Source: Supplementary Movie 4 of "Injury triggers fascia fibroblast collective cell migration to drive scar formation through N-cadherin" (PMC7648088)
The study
The authors film fibroblasts in deep skin wounds of living mice and in skin-fascia explants kept in culture ("SCAD"), using lineage-labelled mice, and test what their behaviour depends on.

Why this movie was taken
It is part of the basic description of the back-skin explants; no inhibitor is mentioned. Explants are 2-mm full-thickness discs (epidermis, dermis, panniculus carnosus muscle, fascia) from newborn En1Cre;R26mTmG mice, cultured fascia side up. Cells with a history of Engrailed-1 expression (fibroblasts called EPFs) carry membrane GFP (green); cells without it, including fibroblasts called ENFs, carry membrane tdTomato (red). Single panel, multiphoton microscopy, z-stacks every 15 min. The supplement says 72 to 96 h of culture; the printed clock runs from 0:00:00 to 12:30:00 (h:min:s), apparently counted from the start of filming. A scale bar is drawn without a value; the related figure panels give 50 µm, but whether this applies here is unsure.

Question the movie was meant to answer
How do the green and red cells, and the tissue as a whole, behave over several hours around the third to fourth day of culture?

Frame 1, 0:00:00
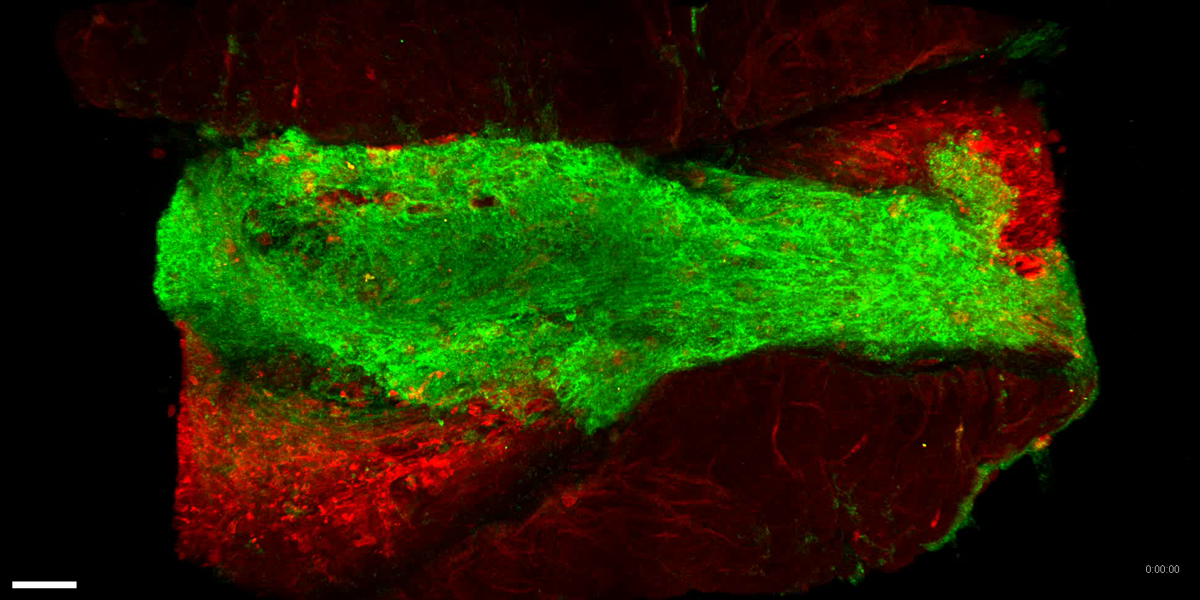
The explant is a full-thickness skin disc cultured fascia side up, so the loose connective tissue beneath the panniculus carnosus faces the microscope. Fibroblasts normally maintain this gliding, matrix-rich layer. After deep injury, other work shows that fascial fibroblasts can move into the wound and pull matrix with them. Cre recombination is permanent, so membrane GFP marks descent from Engrailed-1-expressing cells (EPFs), not current expression or activation. Membrane tdTomato marks all other lineages: ENFs, but also vessel, immune, nerve and muscle cells. The movie asks whether these populations stay put, migrate singly or move together, and whether the tissue deforms with them.

At the start, EPFs already form a dense, almost continuous sheet across the middle of the explant. In its narrower part their processes run largely parallel to its long axis, while the broader end is more mesh-like, with a swirl around a sparse area. This alignment suggests tension or collective organisation, though a still cannot show either. tdTomato-rich tissue flanks the sheet at two opposite corners, and rounded tdTomato cells, possibly immune cells, lie scattered within it. The dim tdTomato expanses on either side, crossed by thin strands that may be vessels or nerves, are probably other skin layers exposed by folding or curling.

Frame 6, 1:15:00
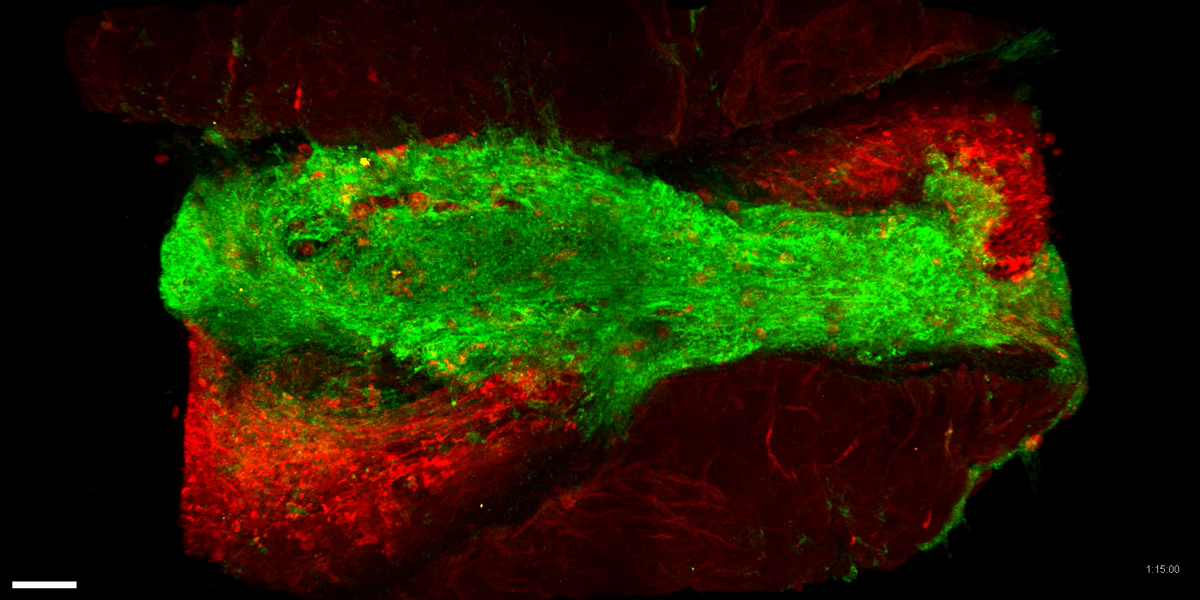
The EPF sheet is contracting as a connected tissue, drawing both ends toward the neck. Clusters and gaps inside its broad end all travel the same way, keeping roughly their order, and carry the nearer part of the neck along with them, while the opposite end and its tdTomato-rich corner edge inward. These opposed movements argue against stage drift. The dim flanking tissue is still in its middle, but its ends also creep inward, a fifth to a third as far as the broad end, so the pull already reaches beyond the EPF layer. In the broad end the shift builds up after the first half hour, to nearly 1% of the explant's length every 15 minutes.

Interior landmarks move farther than the sheet's outer margin, so deformation is uneven. The sparse area in the swirl closes to a smaller gap, and the EPF border draws away from the tdTomato-rich flank beside the broad end, where tdTomato strands become more clearly aligned toward the neck, as if stretched.

Neighbouring fibroblasts moving together suggests mechanical coupling through cell contacts or shared matrix, probably driven by actomyosin. Further curling of the explant could produce part of this apparent shortening.

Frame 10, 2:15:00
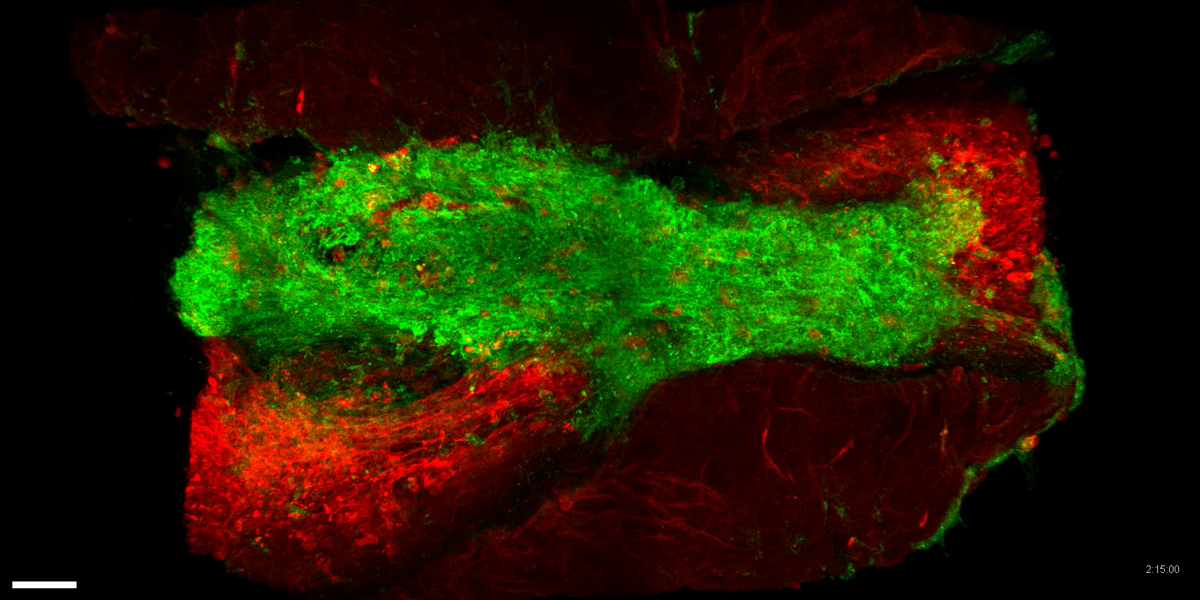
The EPF sheet keeps contracting, but its fastest phase is passing: the small gap in its broad end still advances toward the neck throughout the hour, at about two thirds of its peak speed by the end. Clusters stay in order, and those nearer the neck slow more, so the tissue between them compacts. The outer margin lags and moves mainly in the last half hour. This lag would fit cells pulling within the sheet and dragging its edge through shared matrix or contacts.

The neck itself reverses. EPFs there had been carried toward the opposite end and are now drawn back with the narrow arm toward the broad end, so the point where the two movements meet shifts. Both halves therefore seem to pull on each other, with the balance tipping between them.

At the opposite end, EPFs draw back from the explant edge and the tdTomato-rich corner, exposing aligned tdTomato strands that still bridge to the rim, perhaps as tethers under load. The dim flanking layers barely move.

Within the neck, the parallel processes begin to give way to a coarser mesh, and rounded tdTomato cells become more visible. Fibroblasts may be bunching as the tissue shortens, although rolling could bring different cells to the surface. Alignment therefore need not persist as the sheet compacts.

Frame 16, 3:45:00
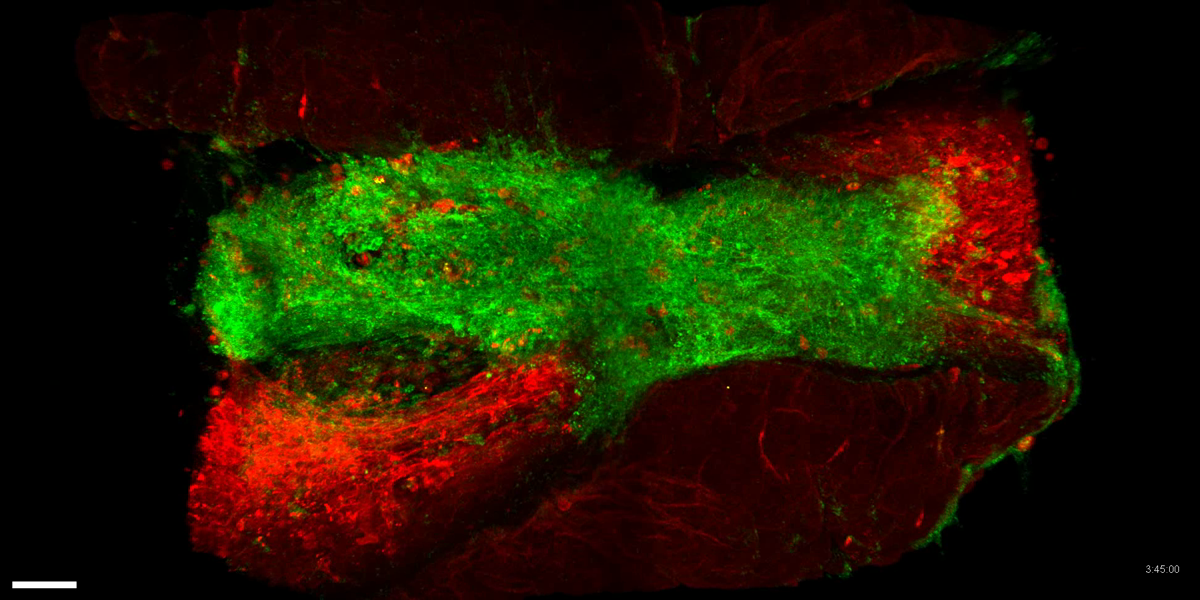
The EPF sheet keeps shortening, though more slowly, and the pull now reaches its far edge. The outer margin of the broad end, which lagged before, travels inward about as far as the interior gap, suggesting that slack has been taken up and load is passing through the connected tissue. EPFs of the narrow arm, including the neck, stream the opposite way, about two thirds as far, so the two halves converge where the broad end meets the neck and tissue is compacted there.

A crease opens and deepens just inside the broad end's margin, leaving the terminal EPFs as a separate lip. This looks like buckling or rolling under contraction, so curling does seem to contribute to the apparent shortening. The adjoining tdTomato-rich flank is drawn inward where it meets the lip, while its far corner hardly moves: it shears, probably as a passive, tethered layer.

At the opposite end, EPFs retreat further from the tdTomato corner, whose rim moves little, so more tdTomato cells are exposed. A notch beside the neck deepens at its broad-end side, and the narrow arm broadens on that side, consistent with shortening tissue bulging sideways. GFP dims in the arm by about a fifth but not in the broad end, so uniform bleaching is not the cause; thinning or tilting is more likely. The interior gap persists rather than closing, so the sheet moves around it largely as a unit.

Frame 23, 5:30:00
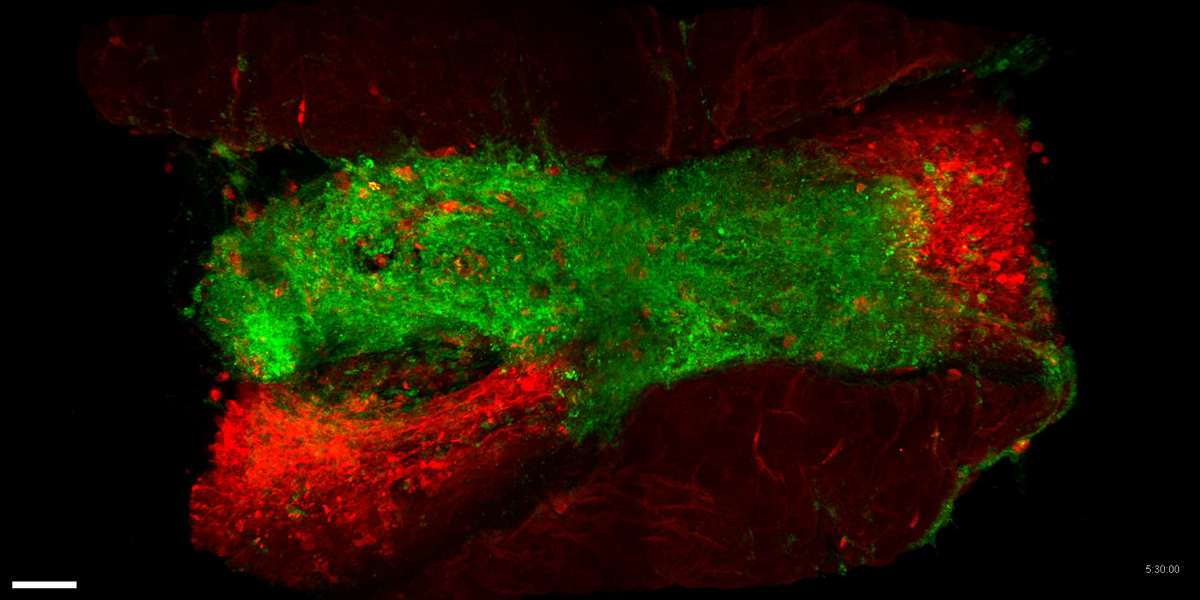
The EPF sheet still contracts along its length, but more slowly and unevenly, and the tissue is folding as well as shortening. The broad end and the neck keep converging, and the neck now travels about as far as the broad end does. In the broad end, the interior gap and the clusters nearer the neck still advance, while tdTomato cells along the opposite side margin barely shift. This shear may help explain the whorl now clearer around the gap's neckward side.

In the terminal lip, EPFs gather into a compact bright knot that slides inward and toward the tdTomato flank, while the lip's outermost fringe moves little, so the margin is no longer being reeled in evenly. Packing or folding of cell layers probably brightens the knot, since this marker does not report activation.

At the other end, the EPF border withdraws from the tdTomato corner by a further 3% or so of the explant's length. The arm widens sideways and largely fills the notch beside the neck, reversing its earlier deepening. Its GFP dims by another fifth or more while the broad end loses little, suggesting thinning or tilting out of the brightest layer, so sideways bulging and unrolling both remain possible.

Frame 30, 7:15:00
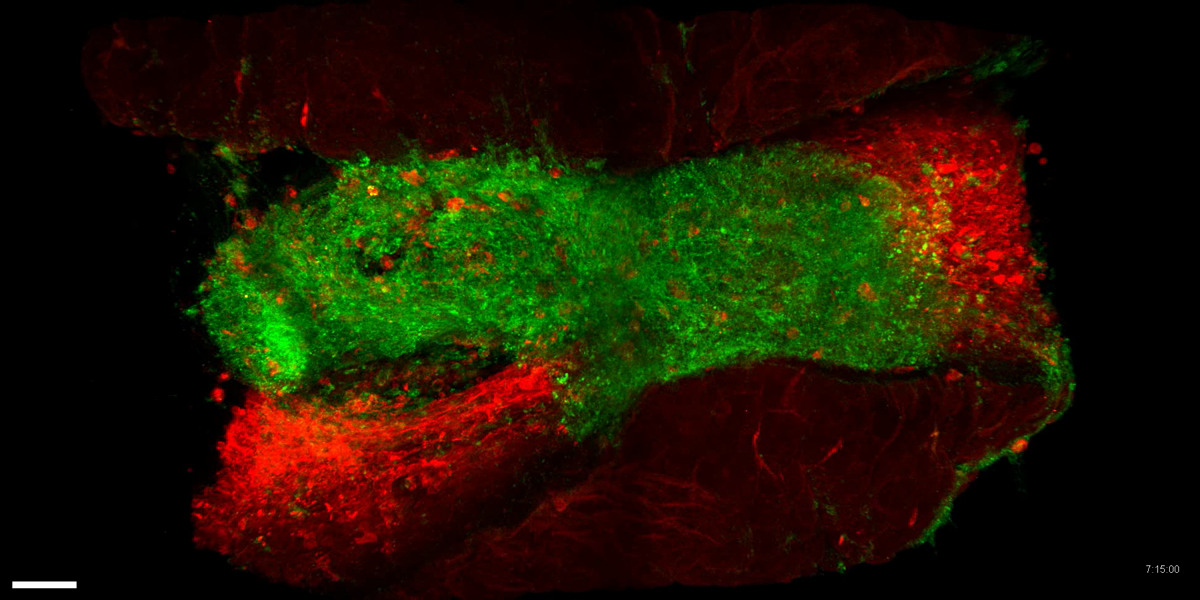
The EPF sheet's contraction runs down: the broad end creeps neckward until about 6:45 and then stalls, while remodelling continues at the two ends. The interior gap and nearby tdTomato clusters move together by about 1% of the explant's length, a few times farther than the almost motionless dim flaps. The gap stays open and the whorl looks less distinct, so there is little sign of further internal shear. The sheet may be reaching a balance between cell traction and the resistance of compacted matrix and tethered flanks, although reduced cell pulling would look similar.

The bright EPF knot slides neckward about as far as the gap, stretching from a compact mass into an oblique ridge along the crease. This suggests that the terminal lip is still folding or rolling against the main sheet.

At the opposite end, EPF withdrawal has stopped. The far half of the arm edges rimward while the neck still creeps toward the broad end, so the arm is being spread rather than shortened. Its border with the tdTomato corner becomes more mixed, with GFP speckles among tdTomato cells. Unrolling or overlap of layers could explain this as well as cell migration; single-cell invasion is not resolved.

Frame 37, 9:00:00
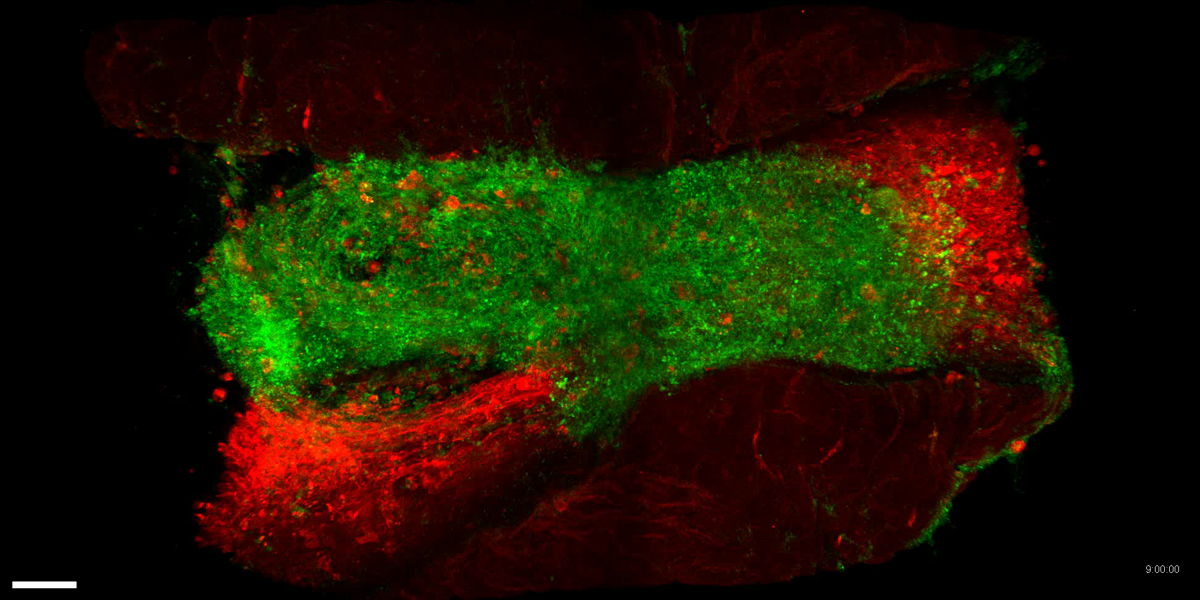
The EPF sheet is no longer contracting, and both of its halves slip partly back outward, the broad end most, so the earlier slowing leads into a small reversal. The interior gap and the tdTomato cell at its edge start drifting away from the neck soon after 7:15 and move steadily by about 8:00, in all by about 1% of the explant's length. The tdTomato clusters along the side margin move much less, so this is shear within the sheet, and arcs of EPFs around the gap look clearer again. The narrow arm meanwhile shifts slightly rimward.

The EPF knot retreats outward over the same period, dims and spreads, while the crease beside it becomes shallower. The lip is therefore probably unfolding, perhaps through elastic recoil of compressed matrix and tethered flanks as cell traction weakens; slipping attachments or a shift in tilt would look similar.

At the opposite end, GFP-positive speckles become more numerous in the tdTomato corner while its rim stays fixed. They also multiply across the arm itself, where the last parallel texture is lost. EPFs there may be rounding up or shedding membrane, so the speckles are not simply cells migrating outward; layer overlap remains plausible too.

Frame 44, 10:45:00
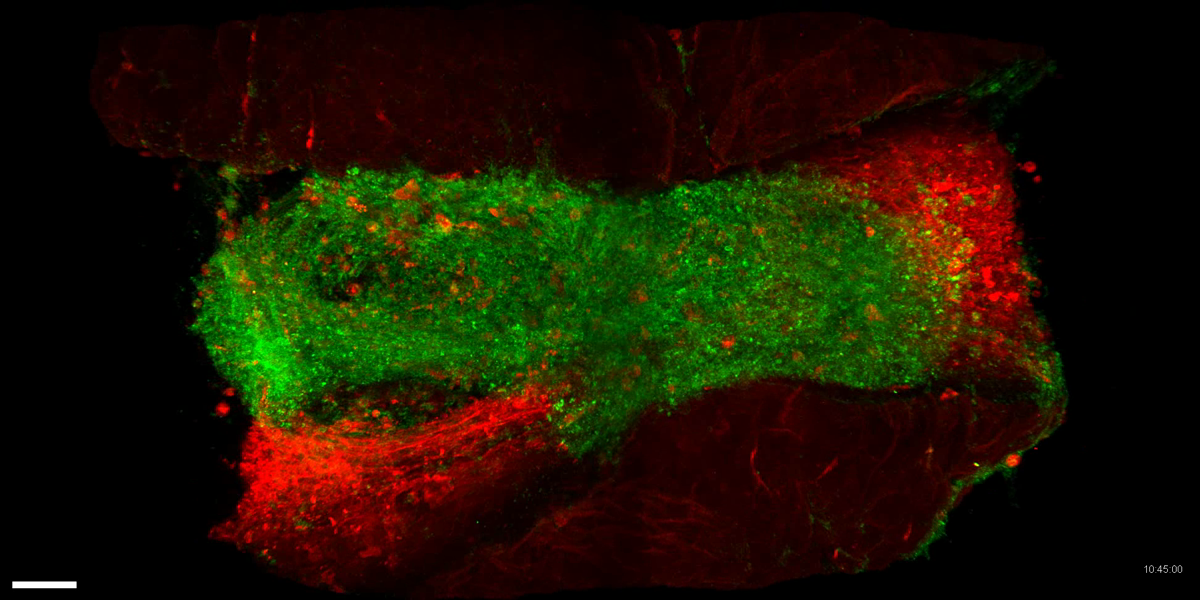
The broad-end EPF sheet keeps sliding away from the neck, but the explant is not simply relaxing, because its tdTomato flanks are now drawn inward. After allowing for a common sideways drift, the interior gap travels outward about twice as far as the tdTomato cluster neckward of it, so the tissue between them is being stretched. Clusters on the opposite side margin lag further, so the sheet shears again, and parallel EPF processes stand out between gap and crease.

The free edge of the crease-side tdTomato flank retracts neckward, while its inner tip stays put; the flank therefore shortens. The dim flaps on either side also come slightly closer together. The bright knot shifts little and spreads into an oblique band, and the crease stays open.

At the other end, EPFs creep slightly rimward as the tdTomato rim moves inward, narrowing that corner. The EPF layer is thus extending along its length while the tissue around it shortens. Elastic recoil alone does not explain this. Traction is probably being redistributed, or the margins are curling beneath a spreading surface layer; neither can be separated here.

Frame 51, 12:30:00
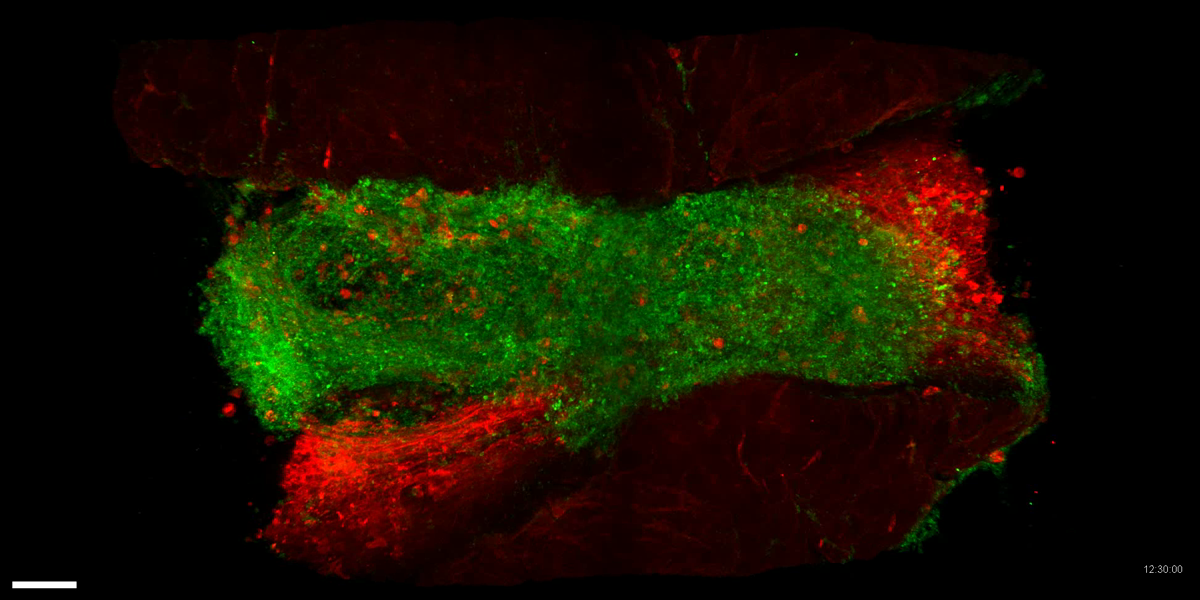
The explant is contracting again, now from its margins, and the narrow arm of the EPF sheet joins in while the broad end does not. Both ends of the dim flaps draw inward, tdTomato corners included, and the two flaps approach each other across the width by about 6%, which drift cannot explain. Most of this comes after about 11:30, so the pull strengthens late. The margins also dim as they retreat, so some of the shrinkage may be edges curling out of view.

The crease-side tdTomato flank retracts most at its free edge while its inner tip holds, and its strands stay aligned, as expected of tissue shortening along its fibres. The EPF lip follows less far, leaving a step where its tip overhangs the flank. At the opposite end, EPFs move inward together with the tdTomato corner, so the arm shortens by roughly 6%. The interior gap, in contrast, barely moves along the sheet and looks broader and dimmer, with rounded tdTomato cells more visible, so the sheet may be thinning there.

Beneath the broad end, layers are therefore probably sliding past one another, whereas in the arm they move together. Deeper muscle or dermis may be contracting or curling beneath the fascia. Over the movie, EPFs move mainly as a connected sheet; directed single-cell migration remains unresolved.

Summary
The fascia behaves as a coupled fibroblast-matrix sheet: EPFs probably pull on one another and on shared matrix, and neighbouring layers are dragged, sheared or folded. At 0:00 EPFs form a dense sheet, with processes parallel in the neck and a swirl at the broad end. Both ends then draw together, fastest at about 0:45 to 1:30 and ever more slowly until about 6:45. Interior landmarks lead and the margin lags; from 1:15 the neck reverses and streams with the narrow arm toward the broad end. The lip beyond a deepening crease folds and packs EPFs into a bright knot, and the neck's parallel pattern gives way to a mesh. By 9:00 the sheet slips partly outward, the broad end most, while GFP speckles multiply in the arm and the adjoining tdTomato corner. From 10:45, and more strongly after 11:30, flanks and outer margins retract; the narrow EPF arm finally follows, but the broad end does not. The explant's projected length falls by roughly a tenth overall. Actomyosin traction probably drives this, but curling contributes, and the reversal could reflect weaker traction, slipping attachments or tilt.

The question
The movie answers partly. EPFs move mainly together, as a connected sheet whose clusters and gaps keep their order (0:00 to 5:30), and not as scattered single migrants. tdTomato cells within the sheet travel with it, while the flanking tdTomato tissue is stretched into aligned strands (2:15, 5:30) and later shortens (10:45 to 12:30). The whole explant contracts unevenly, with folding, a partial reversal (9:00) and late shrinkage of its margins in length and width (12:30). A companion untreated explant with nuclear-labelled EPFs also draws inward, with the nuclei's spread falling by about a tenth over 13:45 and no reversal, so the contraction seems typical but the reversal may not be. In a companion explant given Exherin, an N-cadherin blocker, the spread falls by only about 1%; other work likewise reports that blocking N-cadherin hinders EPF aggregation (PMC10461395). These are single explants. Unresolved are whether EPFs migrate through the matrix or carry it along, how much shortening is curling, which tdTomato cells are ENFs, and what couples the cells in this explant.

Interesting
EPF texture changes from long parallel processes (0:00) to a dim, granular mesh (9:00, 12:30). GFP in the narrow arm falls by almost half by 5:30 while the broad end dims only later, so uniform bleaching is not the main cause. Cells may retract processes as tension falls, round up, or fragment under stress or imaging; thinning or tilt could also dim the arm. The change is clear, its cause uncertain. Test with a viability dye, sparse labelling and an explant imaged only at the start and end.

Rounded tdTomato cells stand out more in the broad end around the gap from 1:15, roughly doubling there by 10:45, but change little in number in the arm. They could be immune cells gathering or emerging, detached dying cells, or cells crowded together and uncovered as the sheet shrinks and thins. I am moderately sure of the local increase, unsure of identity. Test with CD45 and F4/80 staining, death markers and depth-resolved tracking.

The broad-end EPFs and the flanks move out of step late on (9:00 to 12:30), suggesting that layers slip there and that deeper muscle or dermis may pull independently, whereas the narrow arm moves with its surroundings after 11:30. Confidence is moderate for slip, low for its source. Test by tracking collagen by second-harmonic imaging at each depth, comparing fascia-only explants, and locally inhibiting myosin or cutting the flank.

